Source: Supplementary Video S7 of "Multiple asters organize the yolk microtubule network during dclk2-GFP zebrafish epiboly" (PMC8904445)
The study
The authors image live zebrafish embryos to see how microtubules are arranged around the large spherical yolk cell during epiboly, when cell layers thin and spread over the yolk from the animal towards the vegetal pole. The yolk is wrapped by a thin yolk cytoplasmic layer; next to it lies the yolk syncytial layer, which contains nuclei. The blastoderm is the cellular part of the embryo.

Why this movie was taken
It is part of the basic description of the yolk microtubule network over time. The embryo carries the transgene dclk2-GFP, a microtubule-binding reporter, shown in grey; no drug treatment is mentioned. Light-sheet microscopy with alternate illumination from two sides and detection from one side shows half of the embryo sphere. The yolk refracts light, which can degrade the image along the illumination axis and leave a poorly seen central region. Single panel, one frame every 5 min, printed clock 0 to 415 min. Scale bar 100 µm. Starting stage and exact orientation are not stated.

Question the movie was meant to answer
How does the microtubule organization at the yolk surface change, if at all, as epiboly proceeds?

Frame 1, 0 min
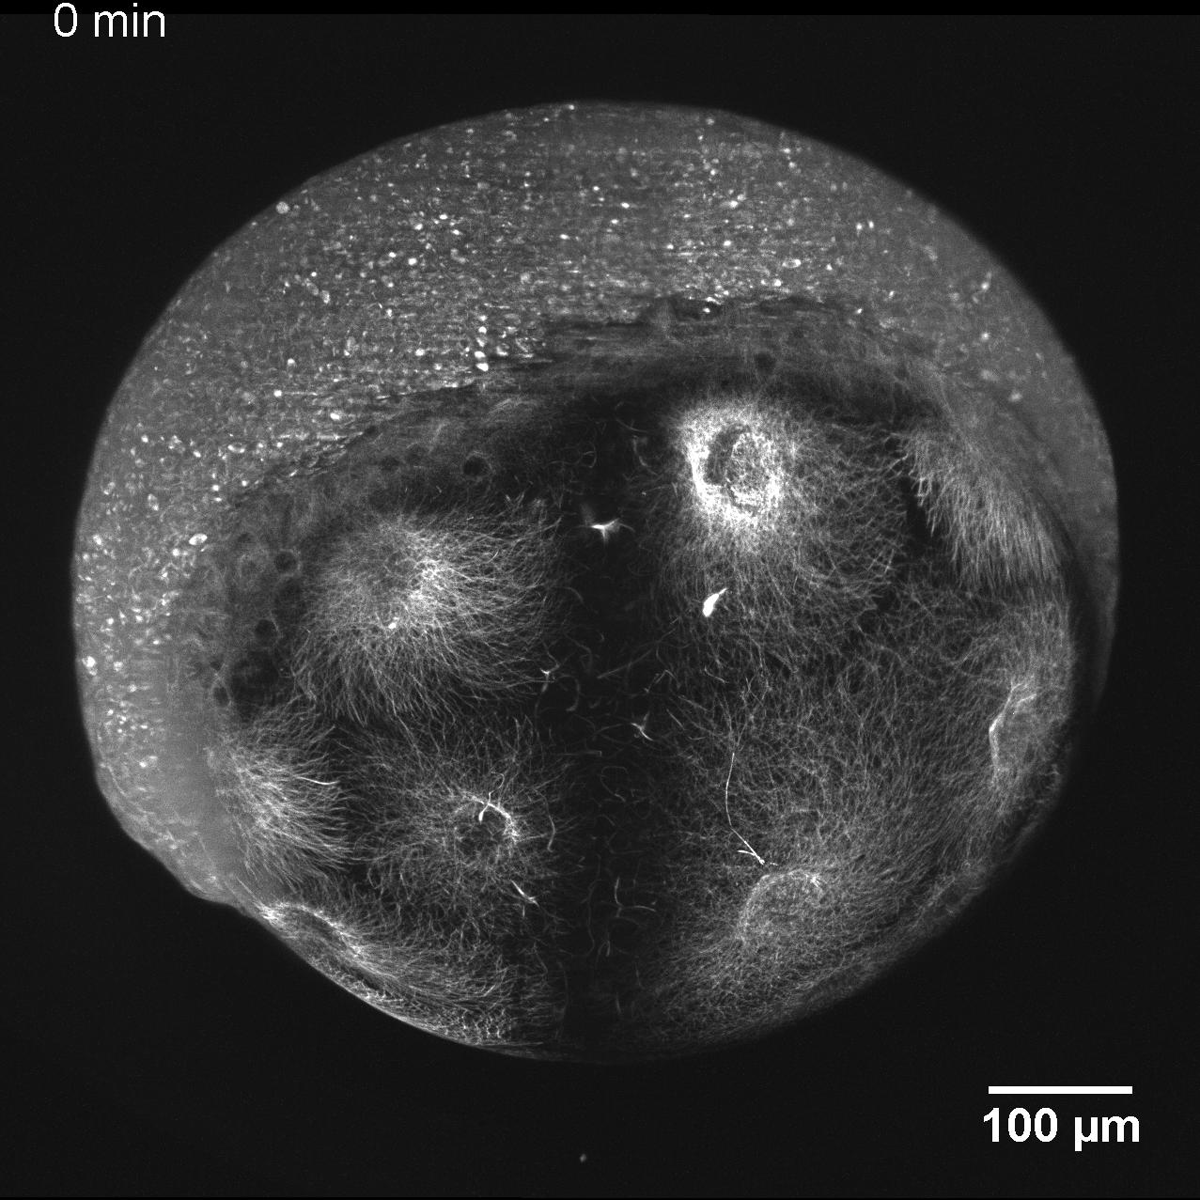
The zebrafish embryo is a cap of dividing blastoderm cells sitting on one giant yolk cell, whose yolk mass is wrapped by a thin cytoplasmic layer. At the blastoderm edge this layer joins the nucleated yolk syncytial layer (YSL). During epiboly the YSL and blastoderm spread vegetally. In the classical picture, yolk microtubules run in parallel along the animal-vegetal axis, associated with the outer YSL nuclei, and microtubule drugs delay epiboly moderately (PMC12912265). dclk2-GFP binds microtubules, so it shows whether the network keeps one layout as the margin advances; proteins of this family can also nucleate and stabilize microtubules (shown for DCX, PMC7726794), so the reporter may shape what it labels.

At the start, the blastoderm caps the animal side and much of the yolk is bare, so epiboly is probably early. Bright spots within the cap are probably mitotic or centrosomal microtubules. Just below its edge, round dark areas about 15 µm wide exclude the reporter and are probably YSL nuclei.

Beyond them, the yolk microtubules form several asters or fans, with filaments radiating 50–100 µm and interleaving with neighbours. About half lie close to the YSL edge; the others lie more than 100 µm from any visible nucleus, so YSL nuclei probably aren't needed at each centre. Several surround a ring or hollow. In a 3D render of another dclk2-GFP embryo, such a dark centre is a pit in the yolk surface, so these rings are probably pit rims. Isolated thick bundles lie between asters. The dark central strip is probably poor illumination through the yolk, not missing microtubules.

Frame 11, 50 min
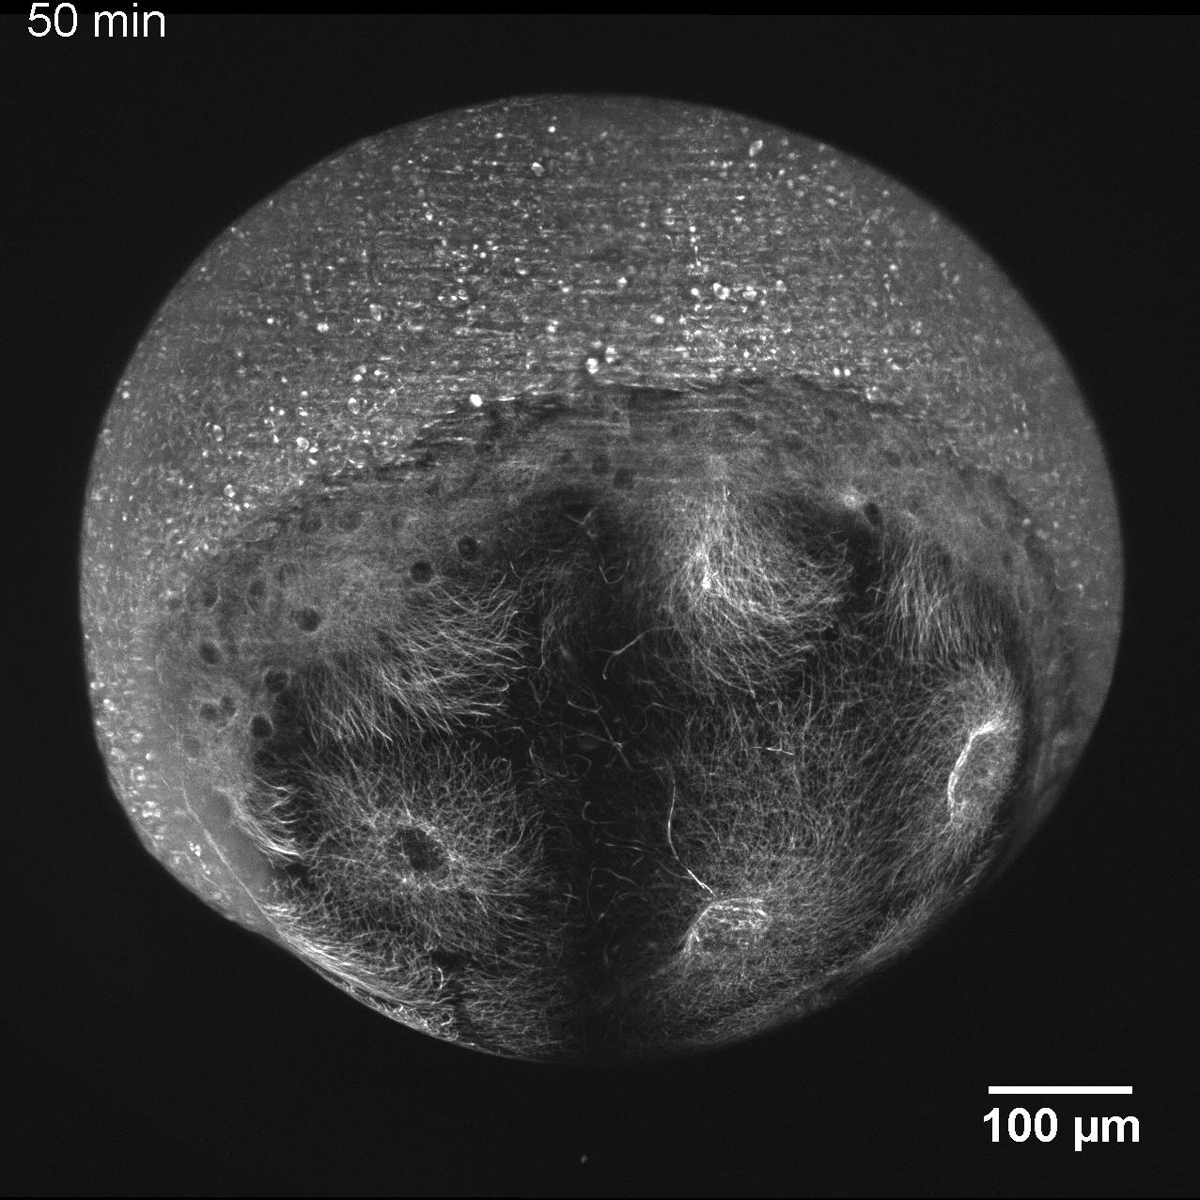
The yolk microtubule network is being remodelled from the animal side as the yolk syncytial layer (YSL) expands into it. The blastoderm edge has moved roughly 50 µm vegetally at mid-margin, although the vegetal asters also shifted together, so some of this may be embryo rolling. Ahead of that edge, the YSL now shows a broader belt of presumed nuclei.

The asters nearest the YSL lose their radial symmetry. On one side, syncytial cytoplasm with nuclei now occupies the former aster centre, leaving a fan of filaments pointing mostly away from the YSL. On the other, the bright hollow aster shrinks and fills in by about 35 min, then dims into a similar fan. The YSL probably absorbs or dismantles these centres, while the surviving outer filaments become the array ahead of it; filaments hidden within the YSL's diffuse signal are another possibility.

Farther vegetally, asters persist, one with a clearer hollow centre, suggesting that reorganization depends on proximity to the YSL.

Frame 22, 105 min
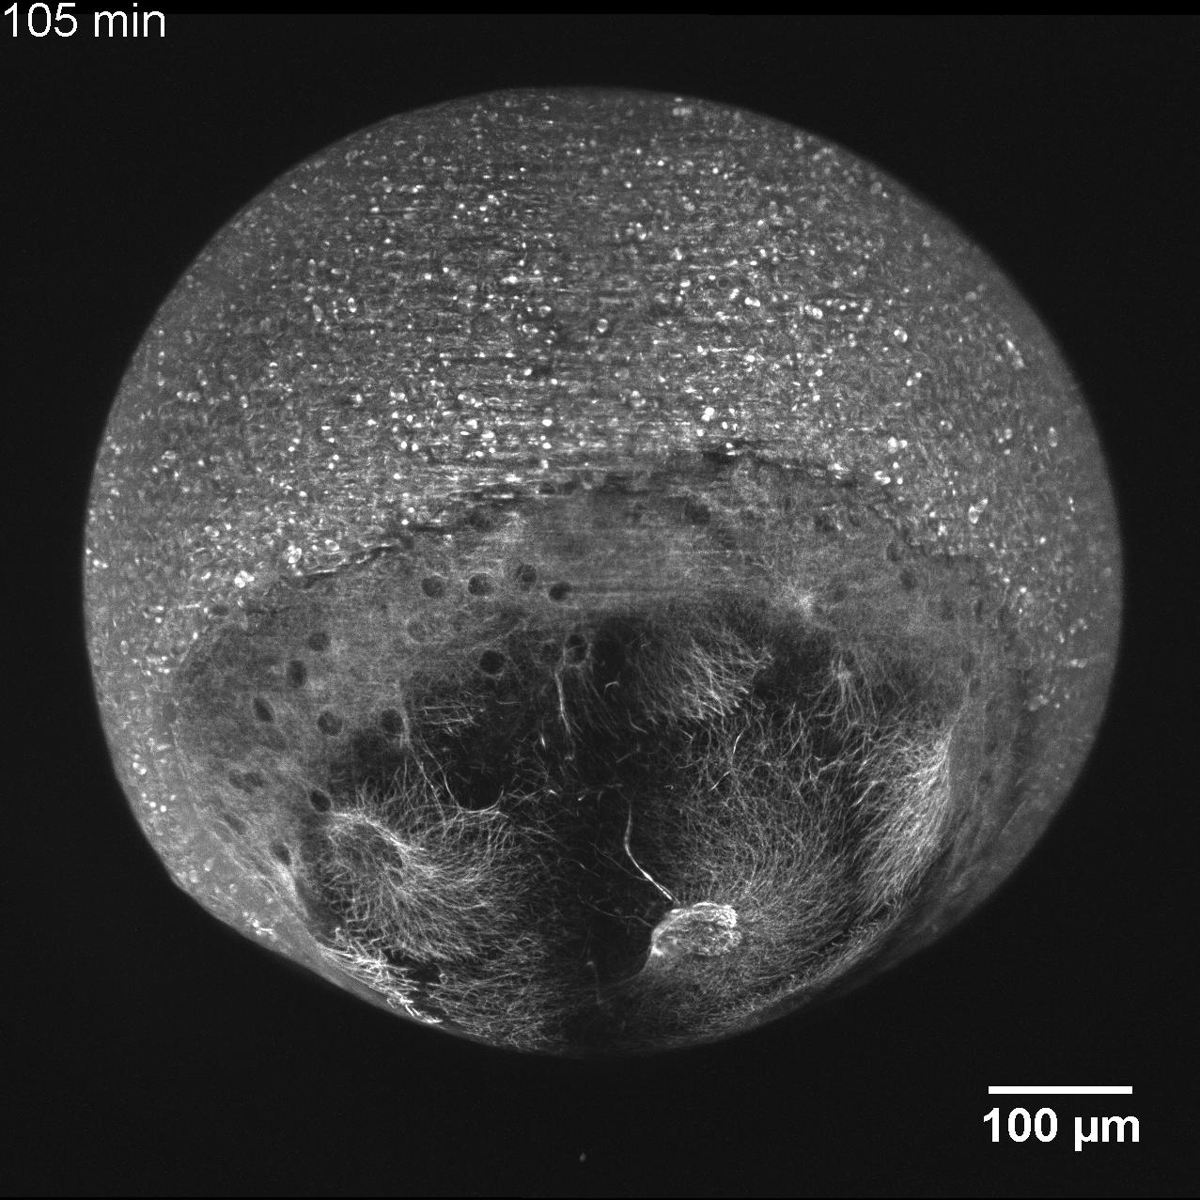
The YSL and blastoderm keep advancing, and the yolk asters give way one after another as the YSL reaches them. The blastoderm edge moves another 50–65 µm vegetally while the vegetal asters shift mainly sideways, so this is mostly true epiboly rather than rolling.

The mid-margin aster loses its bright focus at the YSL edge by about 80 min, leaving a shrinking fan. The hollow aster on the side opens into a fan as the YSL nears it, and the remaining aster with a dark centre becomes lopsided. The most vegetal one still persists, with a brighter, more complete ring. This strengthens the link to YSL proximity.

One earlier fan is nearly gone, leaving sparse filaments, so fans are probably transitional rather than a lasting array, as I suggested earlier.

From about 75 min, another existing fan at the YSL front narrows to a bright focus on the vegetal side of an arriving nucleus, sharpest at 80–85 min, and a similar tuft trails from a front nucleus near the midline. The fan was present before any nucleus was visible at its base, so the nucleus probably gathers existing filaments. It may also nucleate some: in this study's movie of dividing outer YSL nuclei, bright EB3 foci sit beside the nuclei with filaments fanning from them. Motors on such filaments could help move the nuclei, but this movie does not show that.

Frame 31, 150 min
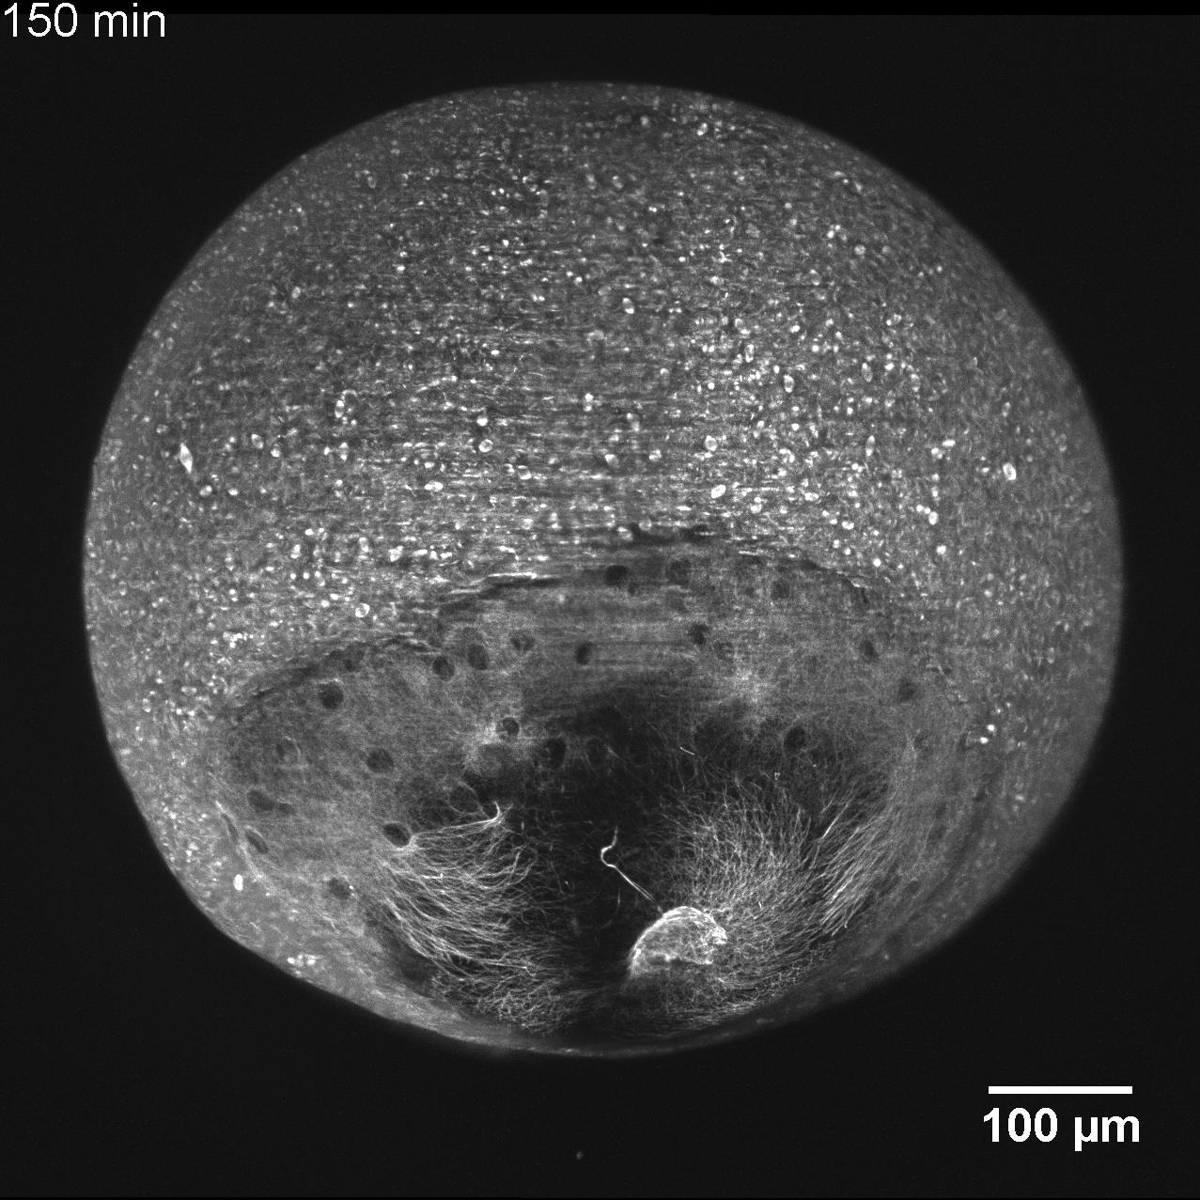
The YSL now reaches the last hollow aster on the side and turns it into a one-sided array, while epiboly continues at roughly 1.3 µm/min (the blastoderm edge moves about 60 µm). The aster's ring opens by about 115 min. From 130 min, its filaments sweep from the YSL edge like a comb, vegetally and toward the midline. Locally, this resembles the classical parallel array, but here it derives from an aster. The mid-margin fan has almost vanished, supporting the idea that fans are transitional.

One diffuse bright focus within the YSL moves vegetally with the margin, so some microtubule foci persist in syncytial cytoplasm. By 140–150 min another forms beside a front nucleus, as YSL cytoplasm encroaches on a rounded, filament-poor gap, and by 150 min comb filaments converge on a second front nucleus at the comb's base. These nuclei may organize filaments or gather those already there.

The most vegetal aster still persists, but its ring condenses into a dense cap. In another embryo of this study asters deepen from a flat surface into half-spheres, so the cap is probably the wall of such a pit seen obliquely. Its attached thick bundle bends into a hook at the free end, probably buckling under compression or dragged by cytoplasmic flow.

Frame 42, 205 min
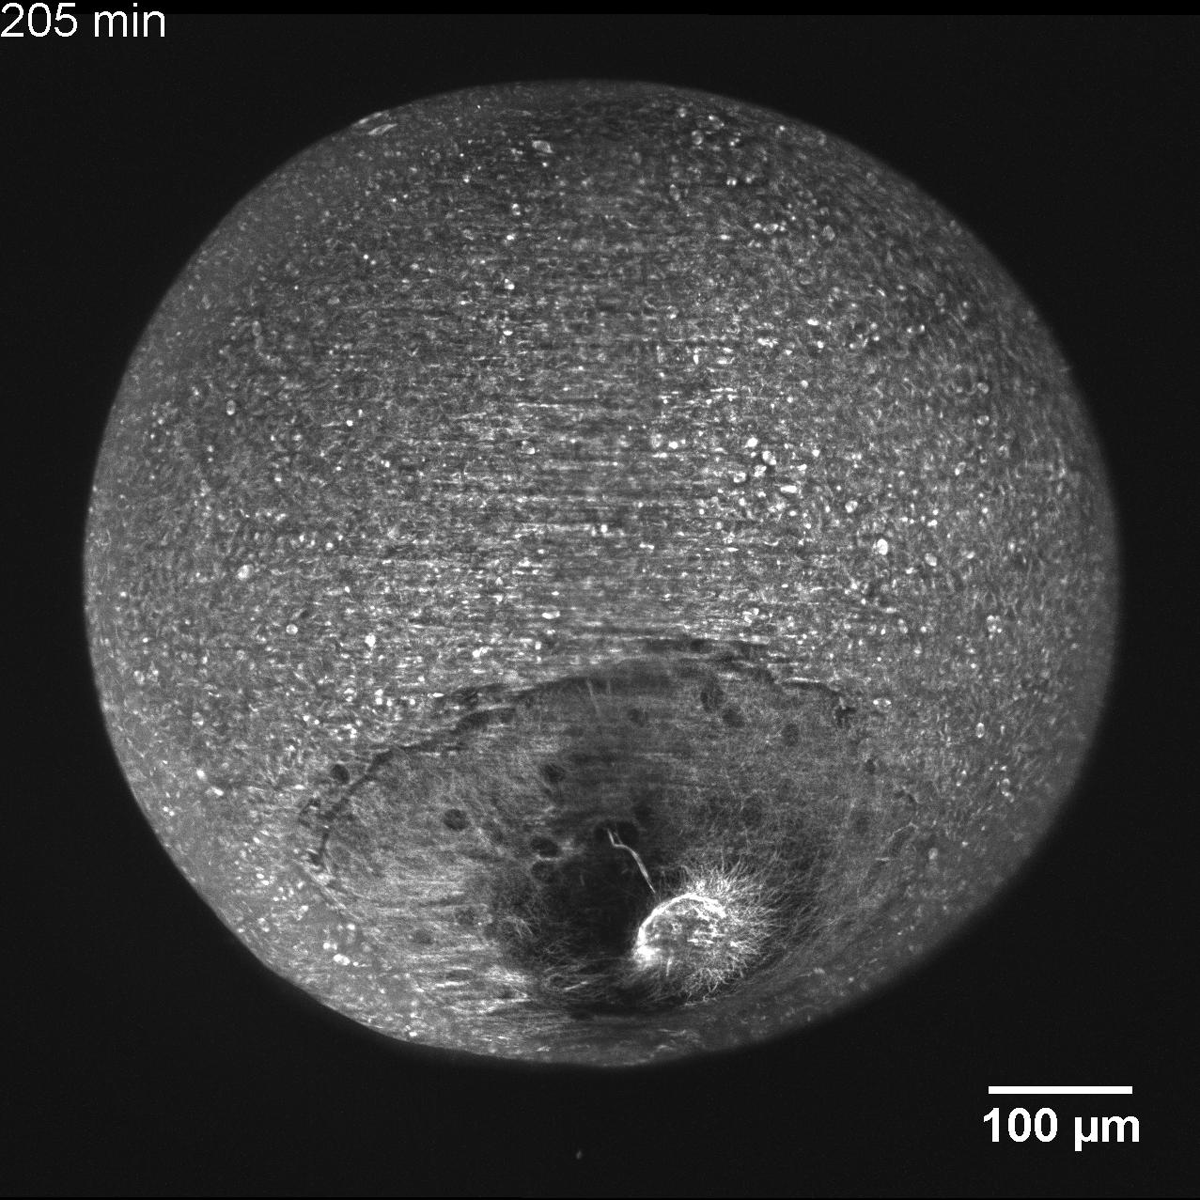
The YSL absorbs the last side array and closes in on the vegetal aster, now the only large aster left in view. The blastoderm edge advances about 75–80 µm, close to its earlier pace. The comb of filaments erodes from its YSL side, with nuclei appearing where its base was, and is almost gone by 205 min. It was therefore transitional rather than a lasting parallel array.

The vegetal aster loses its long outer filaments as YSL cytoplasm spreads around it, while the core opens into a rounder, brighter ring with a corona of short filaments. The cytoplasm beside it holds a fine filament mesh, so the outer filaments may be incorporated into the YSL rather than simply dismantled. A confocal movie of other asters in this study supports this, since filaments remain among the YSL nuclei after the round aster cores have lost their shape. The thick bundle persists; its hook has unbent into a kinked shape, and its free end now lies beside front nuclei, possibly pulled or pushed by them.

The YSL focus near a nucleus brightens around 170–185 min, then fades by 195 min, so such foci are less persistent than I suggested. Blastoderm cells now border several YSL nuclei, and fewer remain exposed, consistent with the blastoderm covering the outer YSL.

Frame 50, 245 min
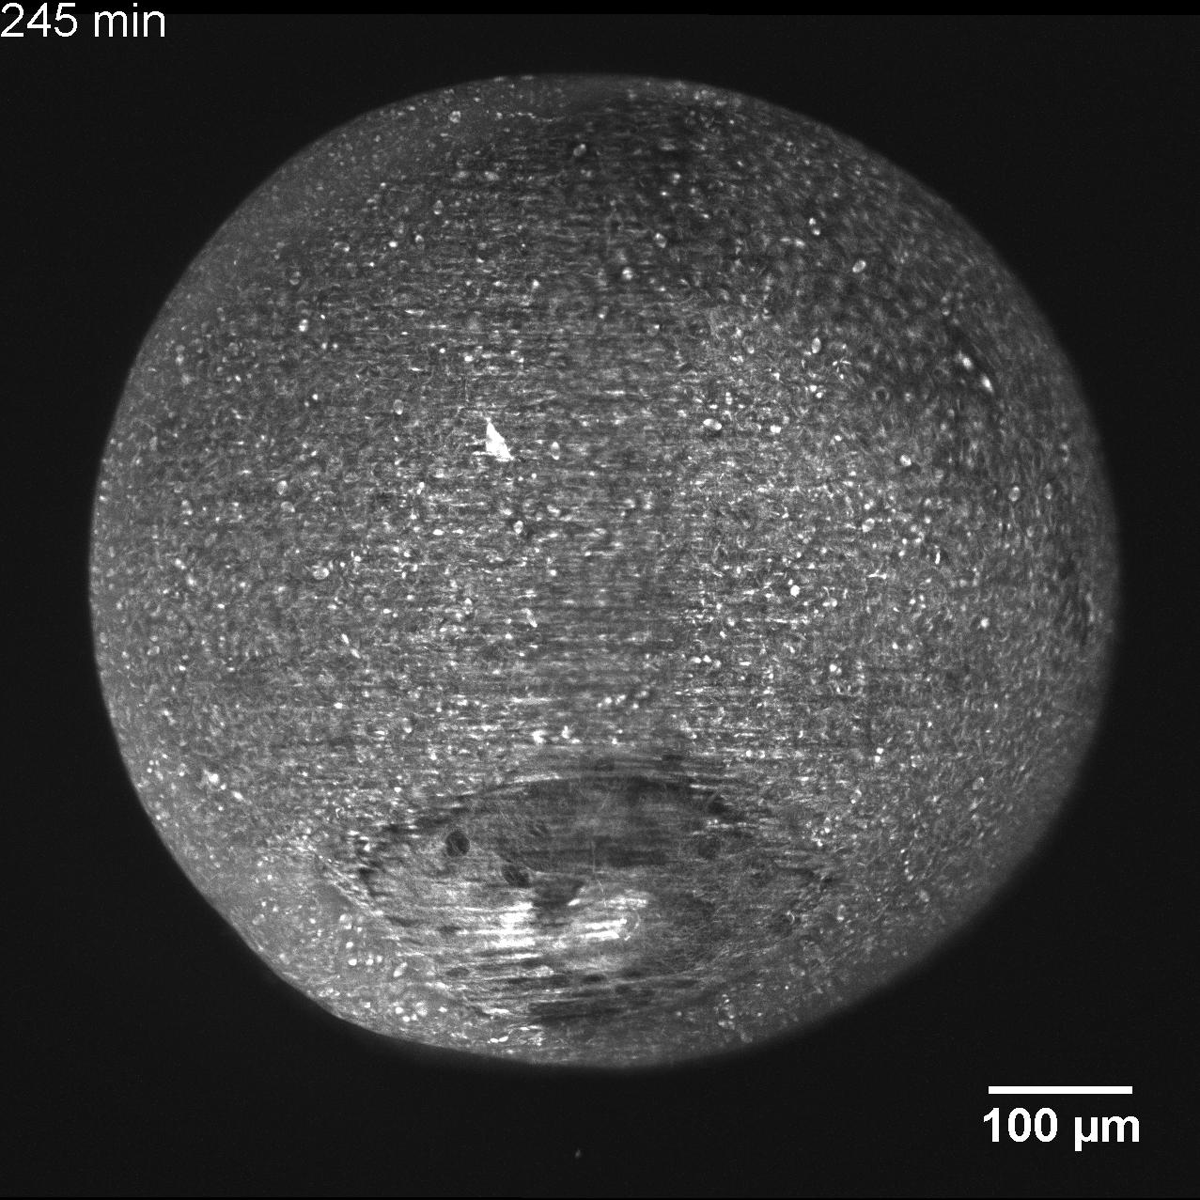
The yolk syncytial layer (YSL) closes around the last large vegetal aster and breaks up its radial layout within this interval, so no radial array remains in view. The aster keeps its ring and corona until about 220–225 min. Its ring then blurs and its filaments shorten, and by 240 min only a compact patch without a corona is left. By 245 min this is diffuse reporter-rich material, streaked by the side illumination. The corona and rim go before the core, though microtubules may be incorporated into YSL cytoplasm, where a fine mesh borders the aster, rather than lost.

The filament-poor gap beside it shrinks from roughly 100 to 30 µm, while reporter accumulates along the facing YSL edge, probably as cytoplasm converges. The thick bundle thins as front nuclei crowd beside it, yet a faint strand about 45 µm long can still be traced at 245 min. It outlasts the radial filaments and appears to lose material gradually rather than shrink from one end, although YSL signal now overlies it.

The blastoderm edge advances about 80 µm in 40 min, faster than before, and covers more of the YSL, leaving few nuclei visible in the foreshortened opening.

